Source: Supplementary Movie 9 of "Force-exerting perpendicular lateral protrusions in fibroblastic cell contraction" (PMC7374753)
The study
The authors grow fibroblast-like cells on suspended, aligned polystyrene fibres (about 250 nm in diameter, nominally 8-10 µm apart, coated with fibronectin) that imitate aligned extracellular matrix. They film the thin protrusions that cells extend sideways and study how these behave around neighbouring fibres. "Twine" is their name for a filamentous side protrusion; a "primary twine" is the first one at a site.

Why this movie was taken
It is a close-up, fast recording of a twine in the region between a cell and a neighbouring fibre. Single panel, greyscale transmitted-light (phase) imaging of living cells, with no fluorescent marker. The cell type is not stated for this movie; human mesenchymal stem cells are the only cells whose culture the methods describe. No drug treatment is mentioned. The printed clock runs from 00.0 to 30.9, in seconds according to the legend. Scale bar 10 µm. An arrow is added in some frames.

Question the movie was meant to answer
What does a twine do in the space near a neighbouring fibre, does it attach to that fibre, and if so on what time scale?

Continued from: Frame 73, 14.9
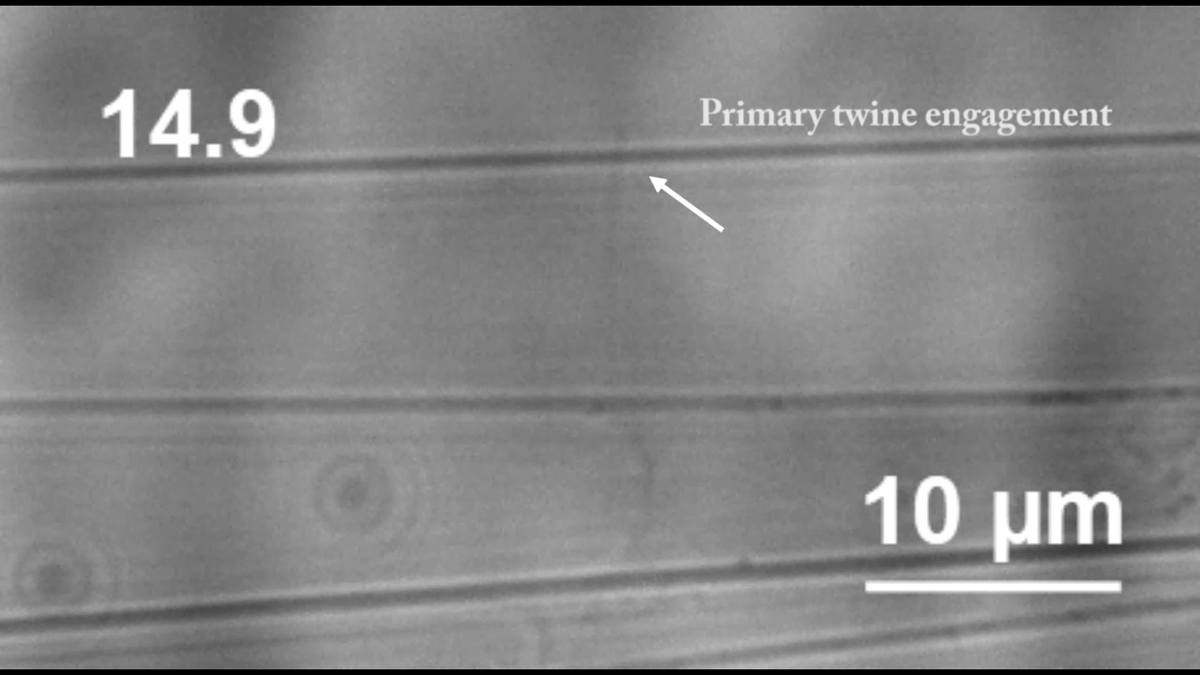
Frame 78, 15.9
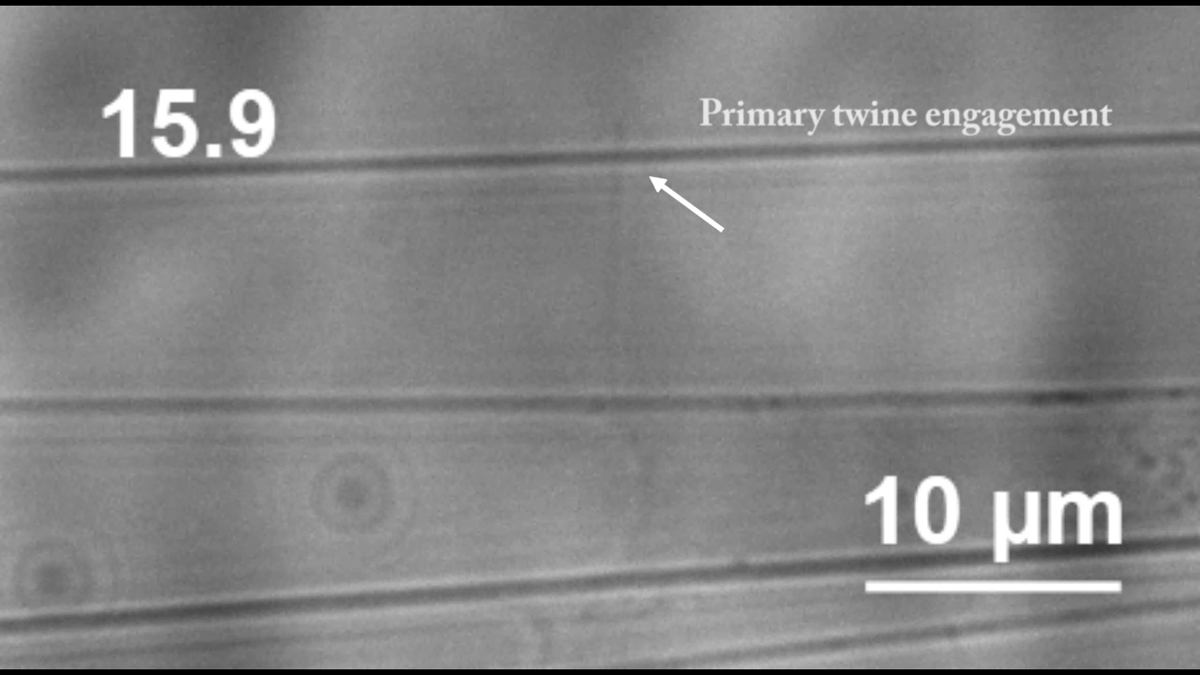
The twine stays on the upper fibre for another second, so the crossing has now been fixed for about 4 s. Its faint, near-perpendicular shaft still meets that fibre at the arrowed site, with the same short continuation beyond it. A shaft as mobile as the one seen up to 10.9 would have swung away, so adhesion gains support, although early integrin bonds and non-specific sticking still look alike.

The cell edge fades in contrast but stays in nearly the same place, bowed toward the cell. An edge anchored at both fibres and under tension would keep this shape, so it gives no sign that the twine's capture has altered the cell body. The upper fibre is undeflected. The granules inside the cell rearrange again, consistent with continuing transport or cytoplasmic movement, without a visible response in the twine.

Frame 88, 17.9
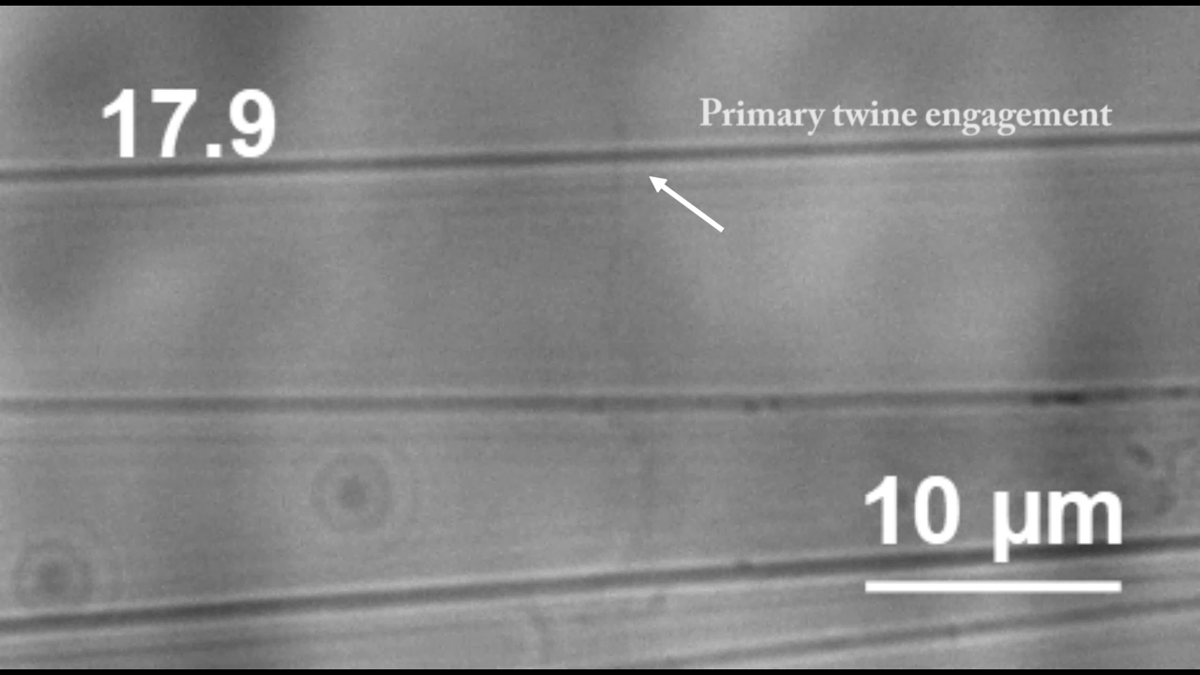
The twine holds the upper fibre through another two seconds, bringing the contact to about 6 s. The crossing at the arrowed site does not move measurably, while the shaft 3-4 µm below it has shifted by about 0.2-0.3 µm since 12.9, from slightly oblique to nearly perpendicular. The twine thus pivots by a few degrees about a fixed point on the fibre, which is what a local bond should allow. This persistence fits integrin-fibronectin bonds forming faster than they break, though non-specific sticking remains possible.

The change of angle could come from slight tightening, from movement at the root or from fluid motion; the upper fibre does not bend, so any myosin- or actin-flow-driven pull is still too weak to detect. The cell edge stays curved in nearly the same place. Inside the cell, granules regroup into fewer, darker clumps, and small spots appear along the middle fibre on the cell side, consistent with material moving within the sheet.

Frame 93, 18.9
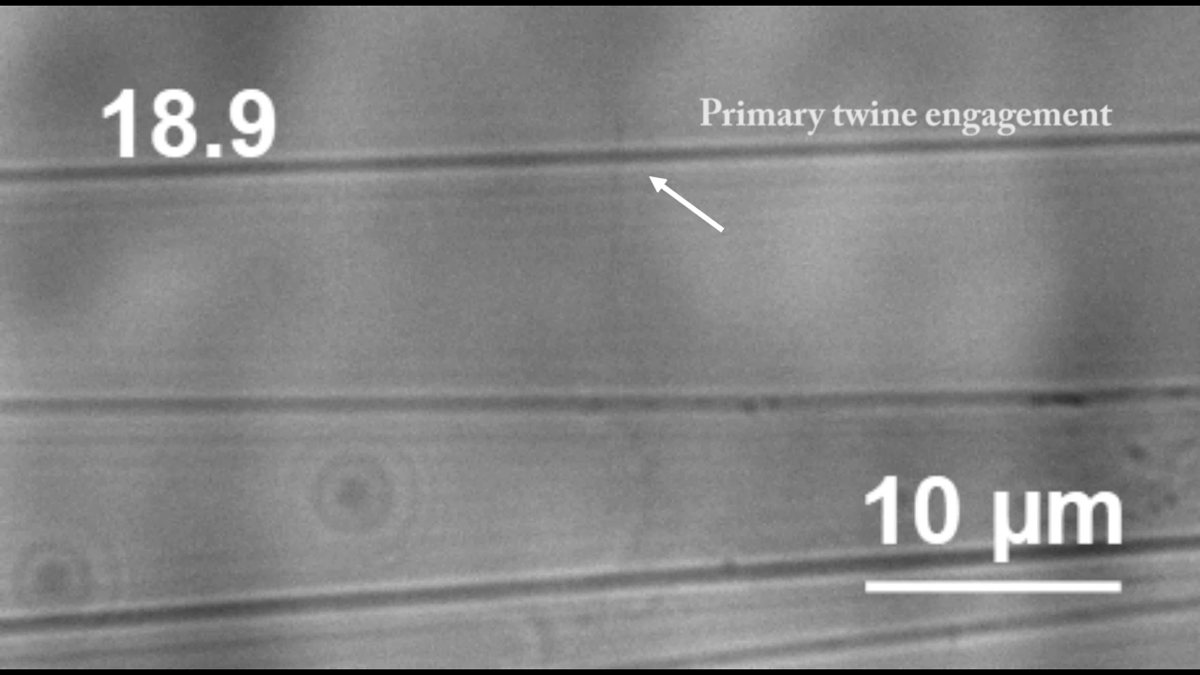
The twine keeps its hold on the upper fibre for another second, so the contact has now lasted about 7 s. Its faint line still meets that fibre at the arrowed site, and the short continuation beyond it stays in place. The shaft in the upper gap remains a weak, near-perpendicular trace that does not swing as the free shaft did. This is what a tethered shaft should look like, although it cannot tell integrin bonds from non-specific sticking.

The cell edge is faint but in the same place, and no fibre bends, so pulling remains undetected. The small spot on the lower fibre moves roughly another 0.5 µm toward the cell edge. It lies on the cell side of that edge, and its speed would suit motor-driven transport of a granule better than typical actin retrograde flow, though its identity is a guess. The granules break into smaller, scattered spots, through cell activity or a focus change.

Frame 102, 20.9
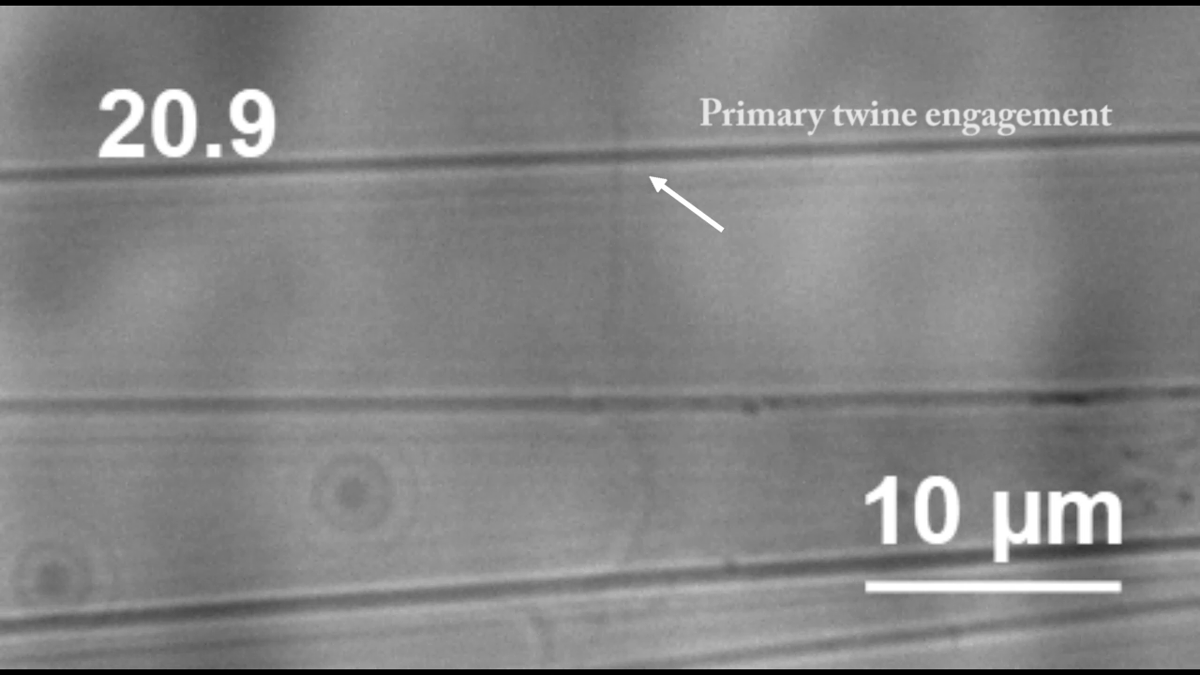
The twine still holds the upper fibre, bringing the contact to about 9 s, and its shaft now looks more like a continuous bridge. From 19.9 the near-perpendicular line can be followed from the contact through more than half of the upper gap, without swinging. The shaft has probably settled closer to the focal plane, as a tethered filament could. It looks nearly straight, which would fit slight tension, but the fibre is undeflected, and a relaxed filament held at both ends could look the same.

The cell edge is clear and smoothly bowed, and can be traced from the middle fibre to the lower one. The twine's shaft points down toward the part of the middle fibre near the corner of this edge, which supports a root at or near that corner; the last few micrometres stay unresolved. The cell sheet and its twine thus appear to share one anchoring region, yet no pulling is evident from either.

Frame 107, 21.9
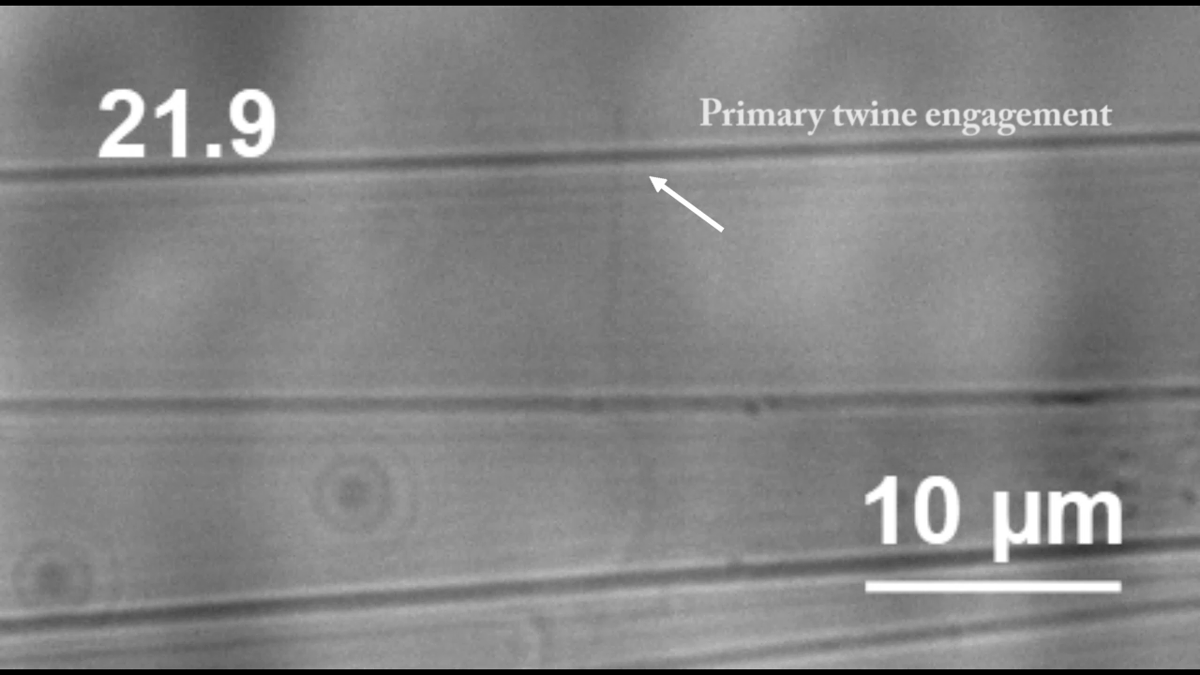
The twine still holds the upper fibre, so the contact has now lasted about 10 s. Its near-perpendicular line stays in place through more than half of the upper gap, with the short continuation beyond the fibre. This adds persistence rather than a new step: the shaft behaves as if tethered, and with the fibre undeflected there is still no measurable pull.

The cell edge keeps its bow and position, with slightly lower contrast. A second curved outline lies just beyond the lower fibre, offset from the first and bowed the same way. It has been there from the start, and is probably the edge of the same cell in the next gap, with granules again on its inner side. The cell would then span several fibres as a sheet whose free borders are drawn inward between them, while a single twine explores ahead of it sideways.

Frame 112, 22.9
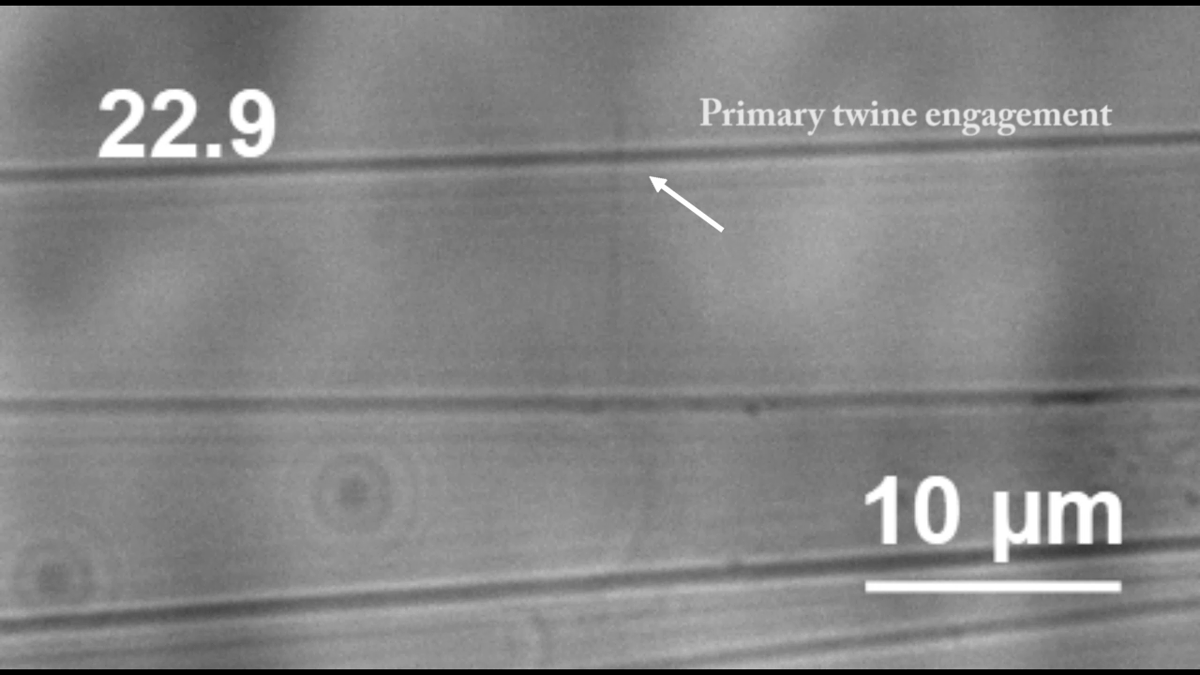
The twine still holds the upper fibre, bringing the contact to about 11 s, with no new step in this second. Its thin, near-perpendicular shaft stays in line with the arrowed site and can be followed through more than half of the upper gap. It does not swing as the free shaft did before engagement. The hold is now several times longer than any pause of that free shaft, which favours adhesion, probably through integrins, though non-specific sticking could last as long.

The cell edge remains bowed toward the cell, and the fibres are undeflected. Contact and pulling therefore remain separate: any force from myosin or actin flow along the twine is still too small to bend the fibre visibly. The granules lose their distinct dark spots, through cell activity or a focus change, with no matching response in the twine.

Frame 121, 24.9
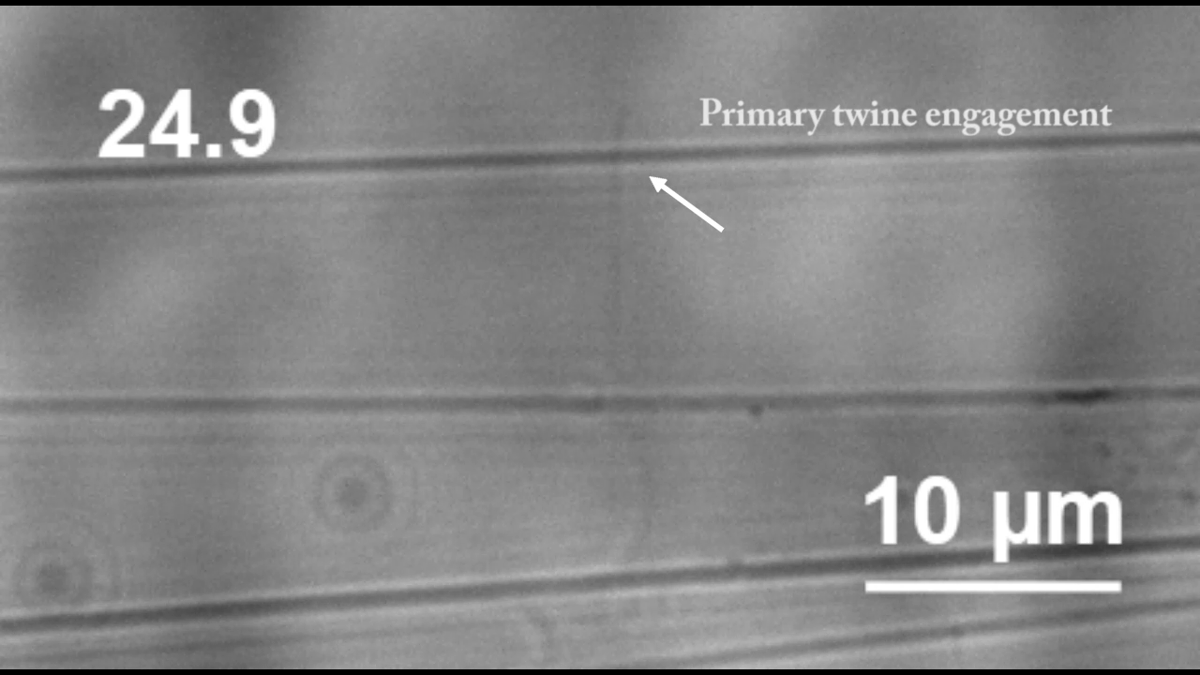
The twine still holds the upper fibre, so the contact has now lasted about 13 s without a new mechanical step. Its near-perpendicular shaft stays in line with the arrowed site. At 23.9 it can be followed through most of the upper gap, and by 24.9 it is fainter but has not swung aside. The piece beyond the fibre leans slightly toward the cell side in both frames, within a few degrees of the limit of detection. If real, this would suggest a free tip overhanging the fibre, with the hold at the crossing rather than at the very end.

The cell edge remains bowed and the fibres stay undeflected, so any pull from myosin or actin flow is still too weak to see. Dark material on the middle fibre, beside the granules, shifts by roughly 0.5-1 µm along it and the granules become distinct again. This fits continuing activity in the cell body, well away from the twine and with no visible response in it.

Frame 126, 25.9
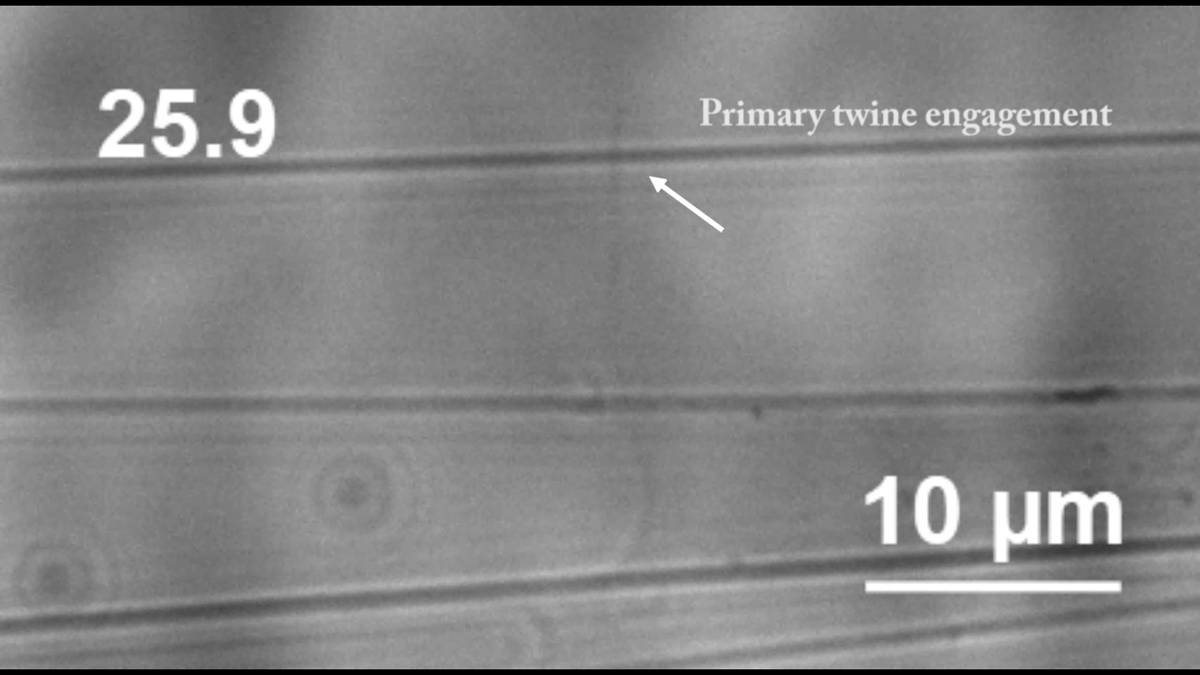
The twine still holds the upper fibre, so the contact has now lasted about 14 s. Its faint shaft and the short piece beyond the fibre remain in line with the arrowed site. The tilt of that piece at 24.9 has not developed further, so it gives no firm evidence of a moving tip. Nearer the middle fibre the shaft is harder to follow, probably because that part lies out of focus while the far end stays held.

The most evident change is at the corner where the cell edge meets the middle fibre, beside the twine's likely root. A small curved feature, about 1 µm across, becomes distinct there and rises into the upper gap. It may be a small ruffle or bulge of membrane at the root; in the same study, the authors describe a lamellum growing at the base of an engaged twine, but this feature is far too small and new to be called that. The cell edge stays plainly bowed, and the fibres are undeflected.

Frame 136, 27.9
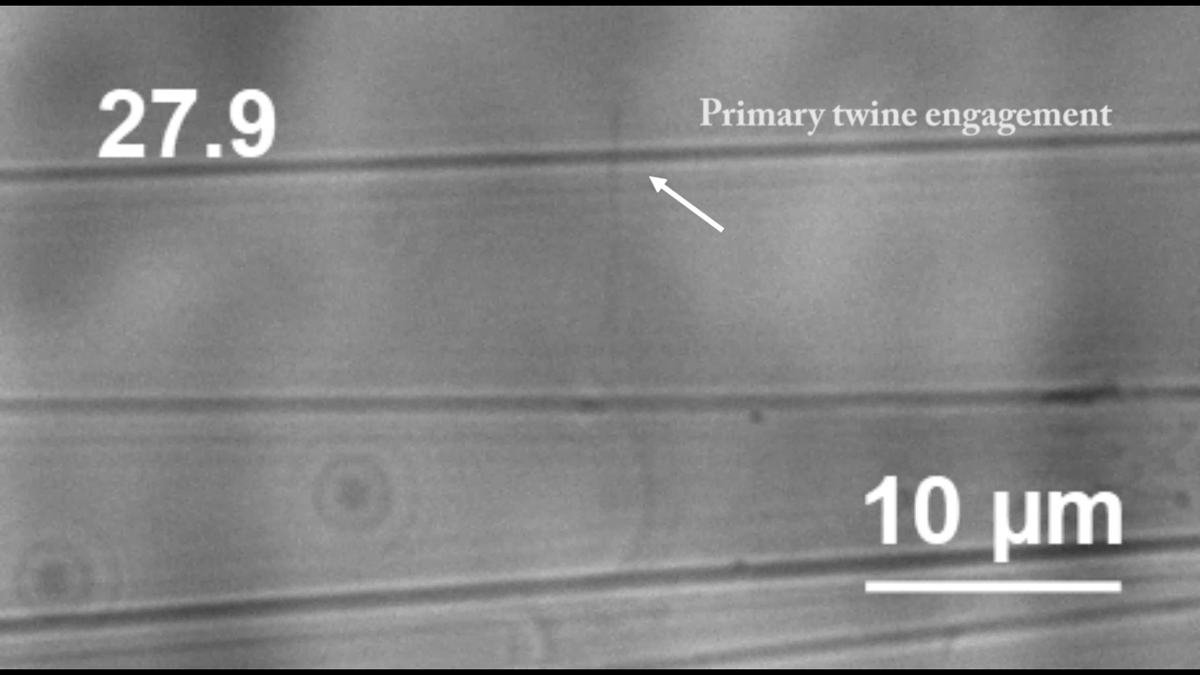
The twine still holds the upper fibre, so the contact has now lasted about 16 s, and its held part has come into better view. By 27.9 the near-perpendicular shaft can be followed through most of the upper gap, while the piece beyond the fibre is darker and about 2 µm long. A fainter trace of similar reach was already there at 25.9, so the twine has probably settled nearer the focal plane rather than grown by actin assembly. Shaft and overhang lie almost in one line, which supports a hold at the crossing with a free tip beyond it.

At the corner by the twine's likely root, the small curved feature persists through 26.9, then shrinks to a compact dark spot by 27.9. A short-lived membrane ruffle folding back would do this, as would a change of height, so it shows local activity at the root rather than a lasting new structure. The cell edge stays bowed and the fibres undeflected: tethered, but without visible pulling.

